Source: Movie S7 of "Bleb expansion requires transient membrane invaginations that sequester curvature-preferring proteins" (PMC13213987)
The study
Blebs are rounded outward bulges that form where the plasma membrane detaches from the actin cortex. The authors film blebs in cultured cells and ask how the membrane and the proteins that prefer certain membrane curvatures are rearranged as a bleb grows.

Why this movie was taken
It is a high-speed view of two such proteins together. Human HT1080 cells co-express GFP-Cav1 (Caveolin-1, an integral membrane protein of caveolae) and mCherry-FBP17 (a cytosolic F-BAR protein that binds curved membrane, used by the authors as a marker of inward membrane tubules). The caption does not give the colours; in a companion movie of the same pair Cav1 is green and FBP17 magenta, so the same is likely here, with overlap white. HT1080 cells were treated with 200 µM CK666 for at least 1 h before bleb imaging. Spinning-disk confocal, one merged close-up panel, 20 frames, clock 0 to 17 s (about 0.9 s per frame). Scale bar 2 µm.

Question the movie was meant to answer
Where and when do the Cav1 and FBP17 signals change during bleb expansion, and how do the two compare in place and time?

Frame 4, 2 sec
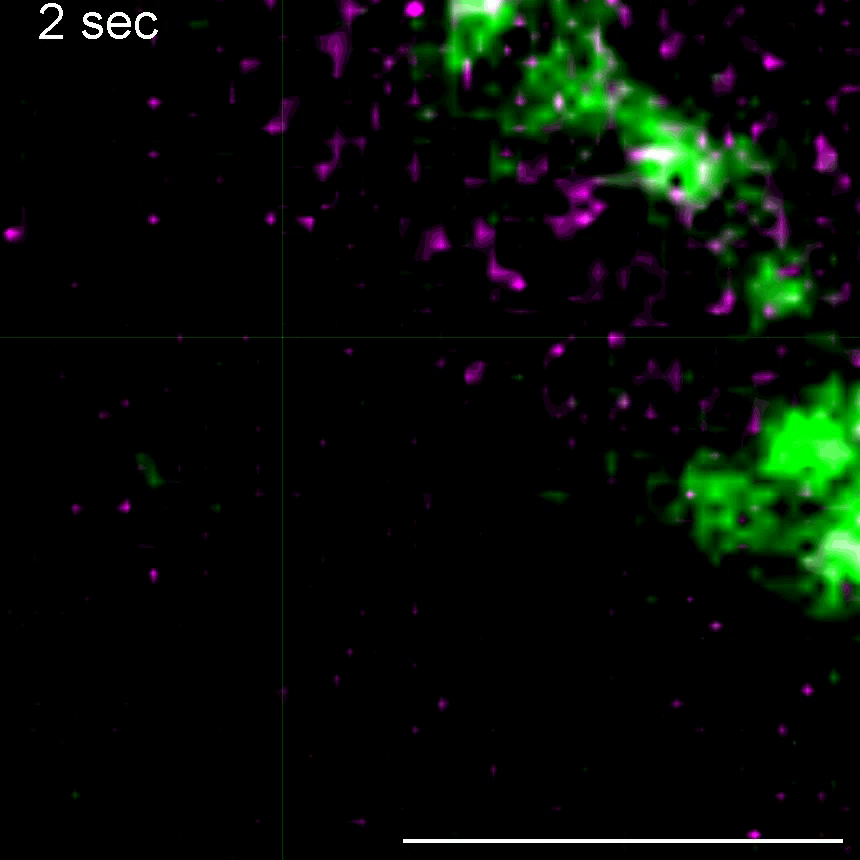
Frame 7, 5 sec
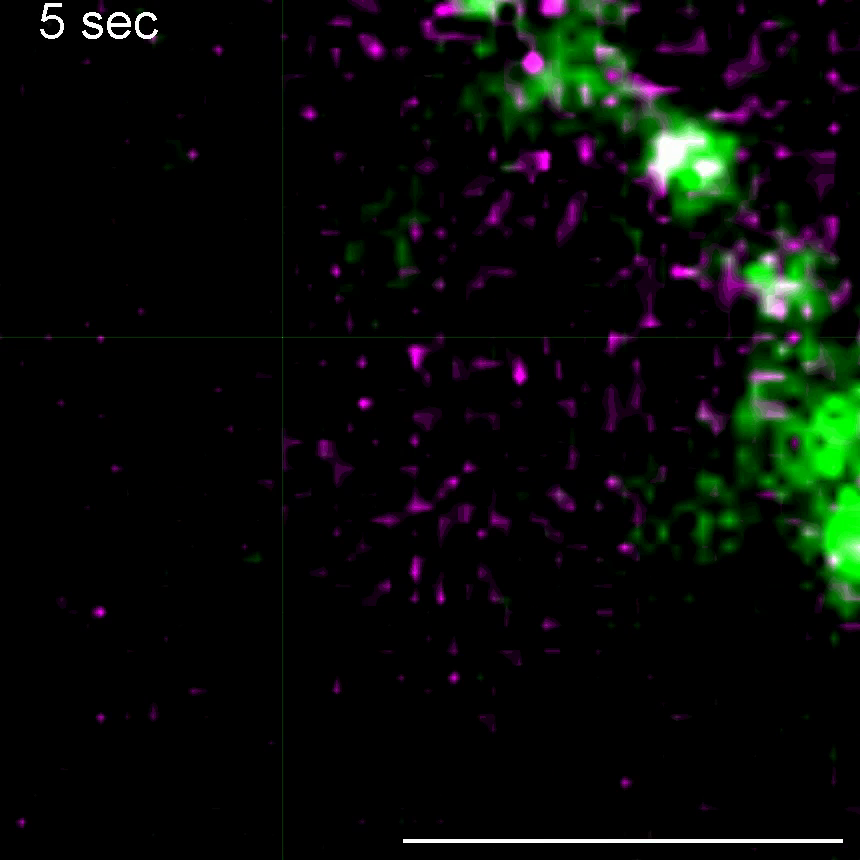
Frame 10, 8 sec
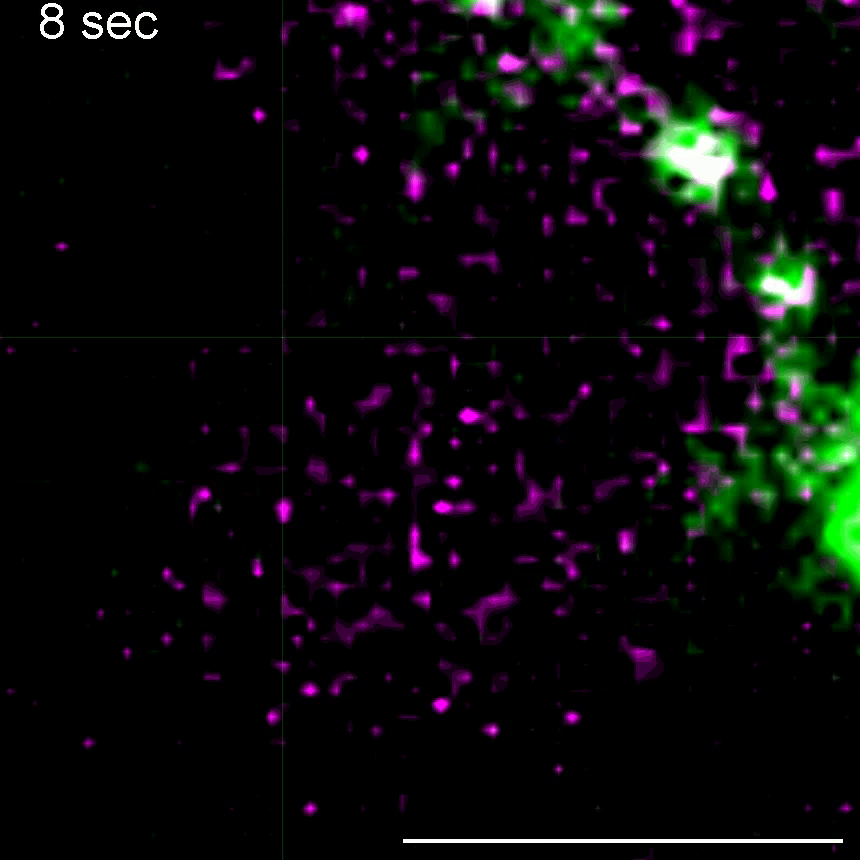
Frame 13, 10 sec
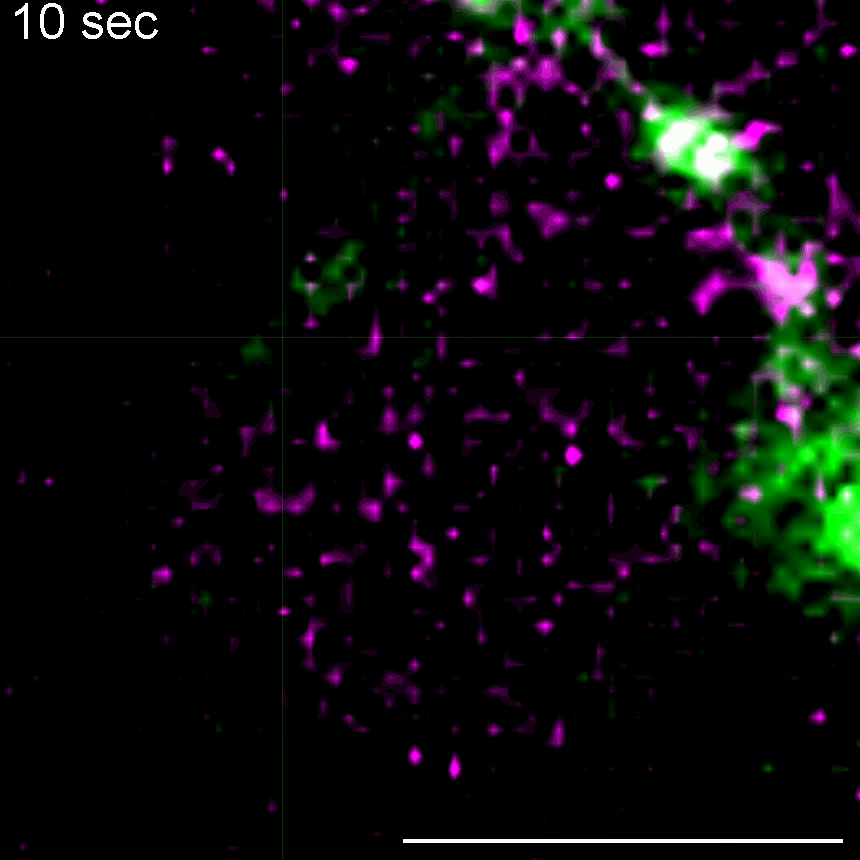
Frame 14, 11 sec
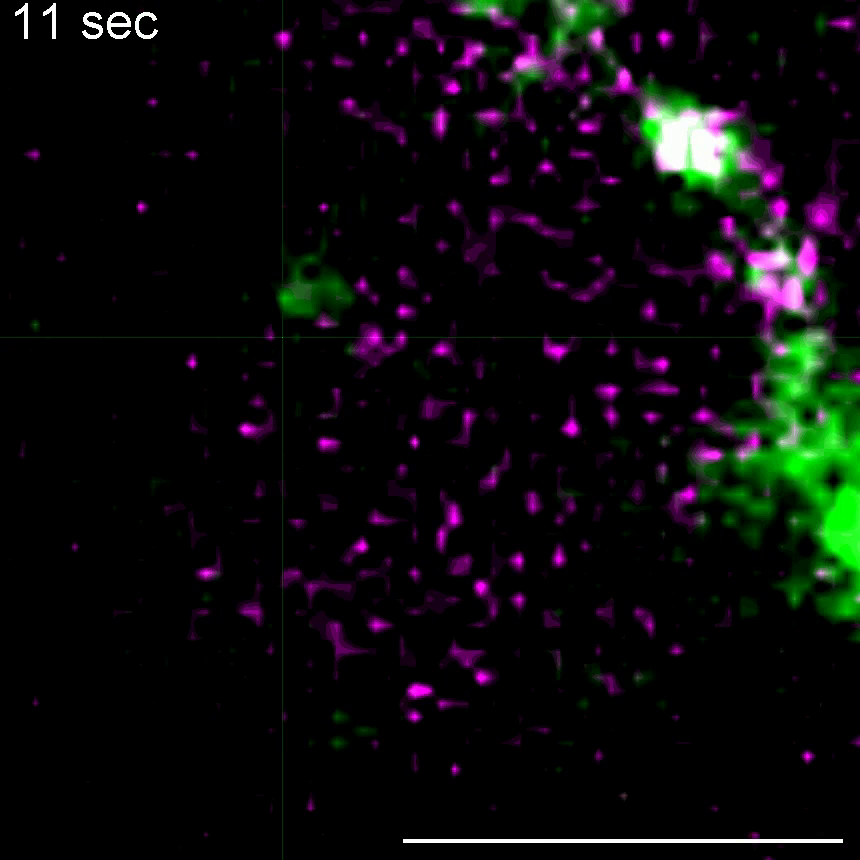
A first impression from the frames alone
Inward-curvature proteins build up at the neck while the bleb is still demanding membrane, and stay there at the plateau. Seen: FBP17 overlap with Cav1 appears on the upper patch from 1 s, on the neighbour by 4-5 s, and persists to 17 s, while the FBP17 flecks that probably mark cytosol advance to nearly 3 µm by 8 s and then stop. Known: caveolae can flatten under raised tension, so a growing bleb might be expected to consume inward folds near it. Inference: membrane flowing or drawn toward the neck could be compressed into new inward tubules there, so the neck would be a fold-forming zone rather than only a reservoir. Alternatives are FBP17 binding to pre-existing Cav1 folds without new folding, or neck membrane moving into focus.

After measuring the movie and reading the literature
Inward membrane folds form as blebs grow
As a cell's membrane balloons outward into a bleb, two proteins that mark inward folds gather in spots at its base within seconds, Cav1 before FBP17 at both spots measured; this is the finding the source paper itself reports.

One might expect a growing bleb to pull nearby inward folds flat. The first reader saw the opposite: markers of inward curvature build up at the base while the bleb grows, and remain when it stops.

In this one bleb the pixels bear that out at both named patches. FBP17 rises from 7 to about 155 display units on the larger patch and from 3 to about 170 on the neighbour, while bleb cytosol stays below about 20. The bleb grows until about 8 s and then holds. Cav1 reaches half its rise before FBP17 at both patches, by about 1.3-1.5 s and 2.5-3 s. After 8 s FBP17 is level on the larger patch and still rising on the neighbour.

Some measurements cut the other way. Cav1 along the visible rim shows no lasting gain; it gathers into patches as other stretches dim. FBP17 also rises weakly at several other rim positions. The display is clipped, so amplitudes and slopes are approximate.

All five other movies opened show signal at bleb bases; two were measured. In the slower Cav1/FBP17 movie, FBP17 under the bleb nearly triples and then returns to 72 on retraction, while rim away from the bleb does not follow. Cav1 there is bleb-specific only early. In the FBP17 and dye movie new spots appear after inflation begins. The order Cav1 then FBP17 could not be tested elsewhere.

What is seen is protein concentrating at fixed spots. That these spots are new folds is an inference: there is no dye here, and FBP17 can join clustered caveolae. The paper shows tubules at other bleb bases by electron microscopy and dye (Figs. 1, 2), and that FBP17-labelled folds scale with bleb size (Fig. 5), which makes new folding the best explanation. The reader's cause, membrane flow compressed at the neck, has no test behind it; the authors prefer curvature sorting, residual cortex and a cytoplasmic boundary, also unseparated.

The finding is the source paper's own. It says folds form afresh at the base although membrane demand is rising, and that Cav1 comes before FBP17, citing this movie. Fig. S4A shows these frames with arrowheads, and Fig. S2K plots FBP17 at the base over a bleb's life, rising, peaking at about a third and staying raised. The continued rise after growth stops, at one of two patches here and in one of two other movies measured, may already be covered by that plot. Real, correctly seen, already published.

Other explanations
1. FBP17 joining existing Cav1 folds that cluster, no new folding (about 15% as the whole story, and probably a contributor). For: rim Cav1 shows no lasting net gain; FBP17 is recruited to caveolae and rosettes and co-clusters with Cav1 after actin disruption (PMC6925243). Against: dye spots at bleb bases with neither protein labelled and CLEM tubules, both in other blebs and another cell line.
2. Neck membrane moving into focus (under 5%). For: single plane. Against: spots shift little (upper about 0.16 um, neighbour under 0.1 um), Cav1 leads FBP17 by seconds, and neighbour FBP17 rises while its Cav1 does not; the paper counts SBIs in 3D.
3. Cytosolic FBP17 filling the bleb: rejected for the two patches (about 10 times bleb cytosol). It may explain part of the modest rise at other rim positions.
4. Display clipping: cannot create the rise; makes amplitudes, half-times and late slopes approximate.
5. Overexpression: the paper shows Cav1 or FBP17 overexpression makes tubules (Fig. 5C-E), so the amount may be exaggerated; dye-only sm01 shows it is not required.

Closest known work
PMC13213987 (opened; source, same movie): same observation and same reading, folds forming while the bleb grows. It differs only in the proposed driver. Nothing is left as new except an unaligned detail (FBP17 still rising at 1 of 2 patches after growth stops), which Fig. S2K's mid-life peak may already cover.
PMC6925243 (opened in passages; nearest outside paper): FBP17 recruited to caveolae and rosettes, moving with Cav1; no bleb base.
Not opened, search abstracts only: PMC8253594 (cofilin at leader-bleb necks), PMC13083957 (CaMKII complex in bleb expansion), PMC5552771 (caveolae flatten under raised tension).

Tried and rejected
First disc and rim measurements used centres offset by the sheet header and were discarded; redone in a check. Single-frame patch-to-cytosol ratios were too noisy because the cytosol is sparse speckle. A lasting net Cav1 gain along the rim: tested, not found. FBP17 confined to the two patches only: not so, a weaker rise occurs at several other rim positions. Cav1 specific to the bleb base in sm06: only early; later the rim away from the bleb is brighter. Repeated frames: none. sm04 ray radii before about frame 7 are invalid (no clear ring); older FBP17 patches beside that bleb fall 67 -> 19 while the new ones rise, so exchange between patches is possible. My earlier submission said three movies were measured; it was two.

